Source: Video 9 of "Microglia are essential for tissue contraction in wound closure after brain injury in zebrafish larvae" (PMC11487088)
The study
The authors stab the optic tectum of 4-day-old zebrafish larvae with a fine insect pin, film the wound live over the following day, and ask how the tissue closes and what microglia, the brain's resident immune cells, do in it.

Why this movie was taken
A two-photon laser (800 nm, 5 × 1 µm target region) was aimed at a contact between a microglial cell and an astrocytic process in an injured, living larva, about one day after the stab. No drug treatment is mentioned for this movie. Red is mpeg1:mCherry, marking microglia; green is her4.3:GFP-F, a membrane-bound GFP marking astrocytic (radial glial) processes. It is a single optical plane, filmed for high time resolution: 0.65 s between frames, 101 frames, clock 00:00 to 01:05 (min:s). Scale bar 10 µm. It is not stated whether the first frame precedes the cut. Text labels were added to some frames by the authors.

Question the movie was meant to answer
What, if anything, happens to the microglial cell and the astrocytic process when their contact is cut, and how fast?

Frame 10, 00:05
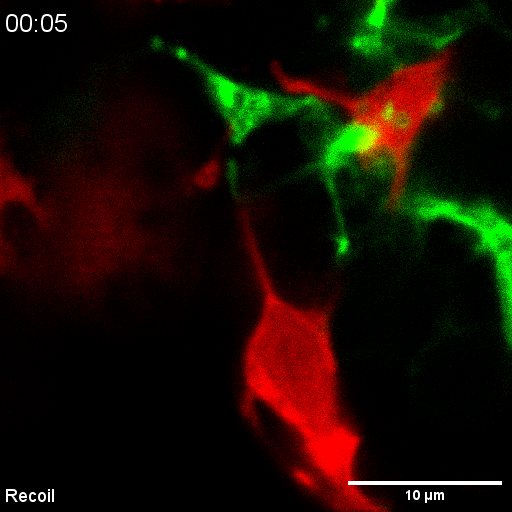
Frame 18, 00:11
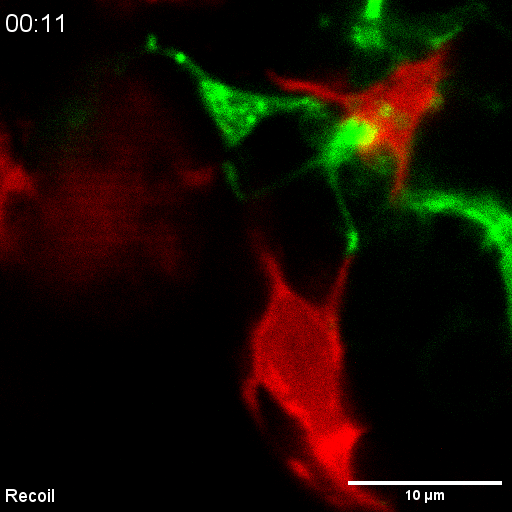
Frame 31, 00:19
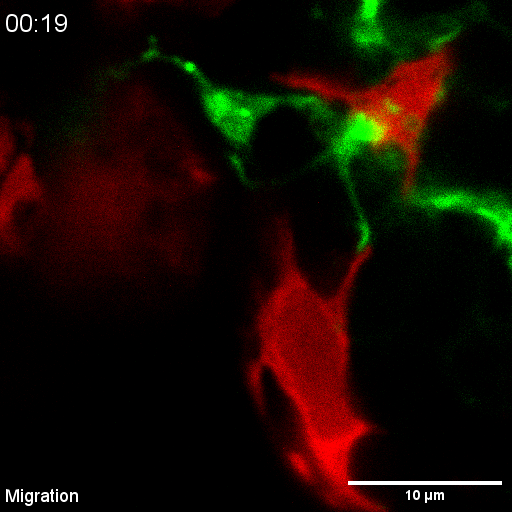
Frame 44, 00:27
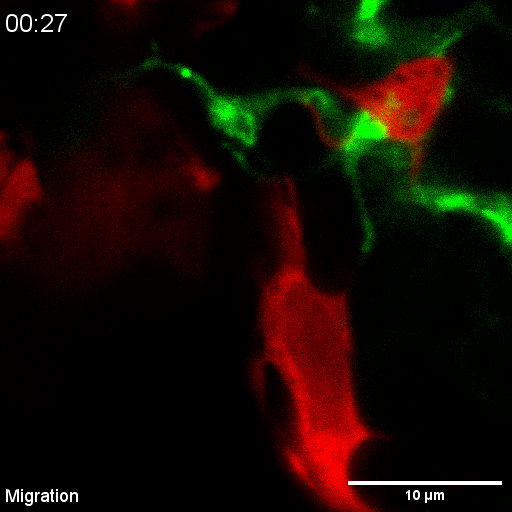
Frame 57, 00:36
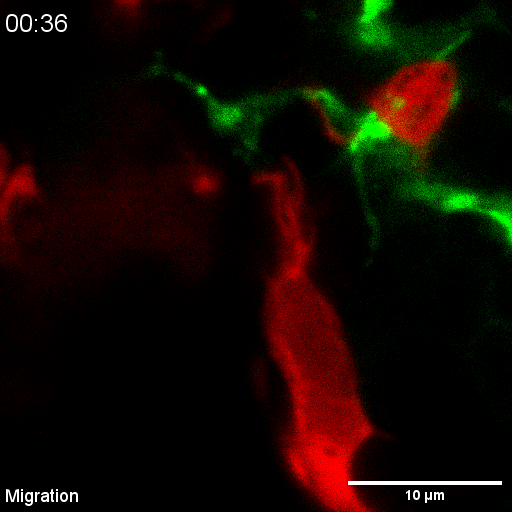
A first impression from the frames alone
Two arms of one microglial cell change in antiphase after the cut. Seen: as the cut arm shortens and blurs (frames 10-23), the side branch sharpens and meets the beaded astrocytic strand. As the arm returns (frames 29-46), the branch fades and its shoulder smooths away. The arm's change reverses, whereas several depth-related changes elsewhere look one-directional: the blurred neighbouring microglial cell keeps fading and the second microglial cell keeps losing processes. Inference: a steady one-way drift does not easily explain a loss and return confined to one arm. The cell may shift actin, membrane or load between arms, or it may rock about its long axis when one attachment is cut. The earlier notes treat the two arms mostly separately.

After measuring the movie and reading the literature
Two microglial arms alternate, cause unresolved
In one filmed brain immune cell, the laser-cut arm shortened and came back while a neighbouring arm sharpened and then faded, but the film is a single thin slice through tissue that moved quickly after the cut, so it cannot show whether the arms trade off or one merely passed through the slice.

A microglial cell in a zebrafish brain wound had one arm cut by laser. The first reader saw that arm shorten and return while a side branch did the opposite, and suggested that the cell shifts load or material between arms, or rocks.

The tests that would settle this, a fast z-stack, an off-target exposure and repeats, do not exist here. What follows rests on one cell and one cycle.

The pattern is in the pixels. The cut arm's tip retreats about 2.5 µm by frames 20-22 and then advances about 4.7 µm by frame 46; the branch tip plateaus at frames 26-32 and is lost by about frame 42. Slopes are opposite in two windows (r = -0.95, -0.92) but only -0.60 overall. The branch trails, so for 8-9 s both arms are long.

I lean towards visibility, not growth. The branch goes from blurred to sharp to blurred. A faint streak of similar reach leaves the same shoulder before the cut. A lower-left process of the same cell fades for good, so the plane or the cell did shift. Real growth would have run at about 40 µm/min, over three times the published filopodial speed in zebrafish microglia. The returning arm is 2.8 µm to the side of the cut one and may be a different protrusion.

Several results cut against me. The tissue was not drifting steadily: it changed slowly before the cut, faster just after it, then slowed (lag-7 similarity 0.978, 0.889, then about 0.95-0.97). The other appear-then-fade patches I first counted were mostly sideways movement; with that allowed for, the branch, the strand end it touches and one small patch remain. The earlier streak is offset by about 1.5 µm, and my brightness scaling across the frame 9 step varies between regions from 0.18 to 0.83. The branch brightens straight after the cut.

So the change is local and follows the cut. Tilt or stretch of cell and tissue fits that, with the bead and dark space also shifting, and is close to the reader's 'rocking'. An active trade-off is not excluded, but nothing here demonstrates it.

The one comparable movie, V8, shows no trade-off. The paper plots the arm's recoil and return, in 2 of 2 fast cases, and leaves the branch unmeasured. Seesawing arms are known in branched cells without cutting. Judgement: real appearance, mechanism undecided, apparent branch length most likely partly optical; low interest without volume data.

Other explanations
1. Local stretch or tilt in which the branch truly lengthens passively as the cell or tissue recoils (about 20%; overlaps with the lead, and with the first reader's 'rocking'). For: faster tissue change after the cut; bead at the strand tip moves about 25 px right and 12 px up over f10-36; dark-space area 8180 -> 9824 (f25) -> 6822 px (f70); the strand end and branch share the transient. Against: bead was already moving slowly before the cut; no volume data.
2. Active trade-off of actin, membrane or load between arms (about 12%). For: onset just after the cut, opposite slopes, local to this cell. Against: 8-9 s with both arms long, apparent speed above filopodia, blur-sharp-blur, probable earlier branch, 0 of 1 repeat.
3. Independent growth and retraction of two processes (about 13%). For: return to the cut site is reported in 2 of 2 fast cases; imperfect antiphase. Against: branch speed.
4. Bleaching or the f9 brightness step: cannot explain a rise and fall after f10.

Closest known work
Nearest: PMC12757058 (opened, passages): seesaw oscillations between competing arms of branched endothelial cells, and in simulations for macrophages; same out-of-phase pattern, but spontaneous, on patterned networks, uncut. PMC11487088 (opened, passages and Methods): same movie; arm recoil and return reported, branch not. PMC9674339 (opened, passages): zebrafish microglia engulf with one branch at a time, linked to the centrosome; process speeds; no cutting of processes in the passages read. PMC4900667 (opened, passages): membrane tension in competition between protrusions, neutrophils and models. PMC6513965 (opened, passages): microglial processes move to laser damage at about 1-3 µm/min in mouse; no arm trade-off in the passages read. Left as new if real: an opposite, reversible change in a second arm triggered by cutting the first, in vivo; seen in 1 cell.

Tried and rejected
My first claim that other structures show the same appear-then-fade behaviour: mostly withdrawn after the motion-tolerant test. My claim of steady drift from before the cut: narrowed, because change over f1-8 is slow and speeds up after the cut. Fixed-box mCherry as arm length: includes the shoulder. Lagged correlation of differenced traces: single slow waves, not used. Hub, triangle and late right-fibre registration: affected by shape change. Branch tip after f42: tracker jumps to the body edge. Bead brightness as a focus score: weak, r = 0.30, since the bead only fades.

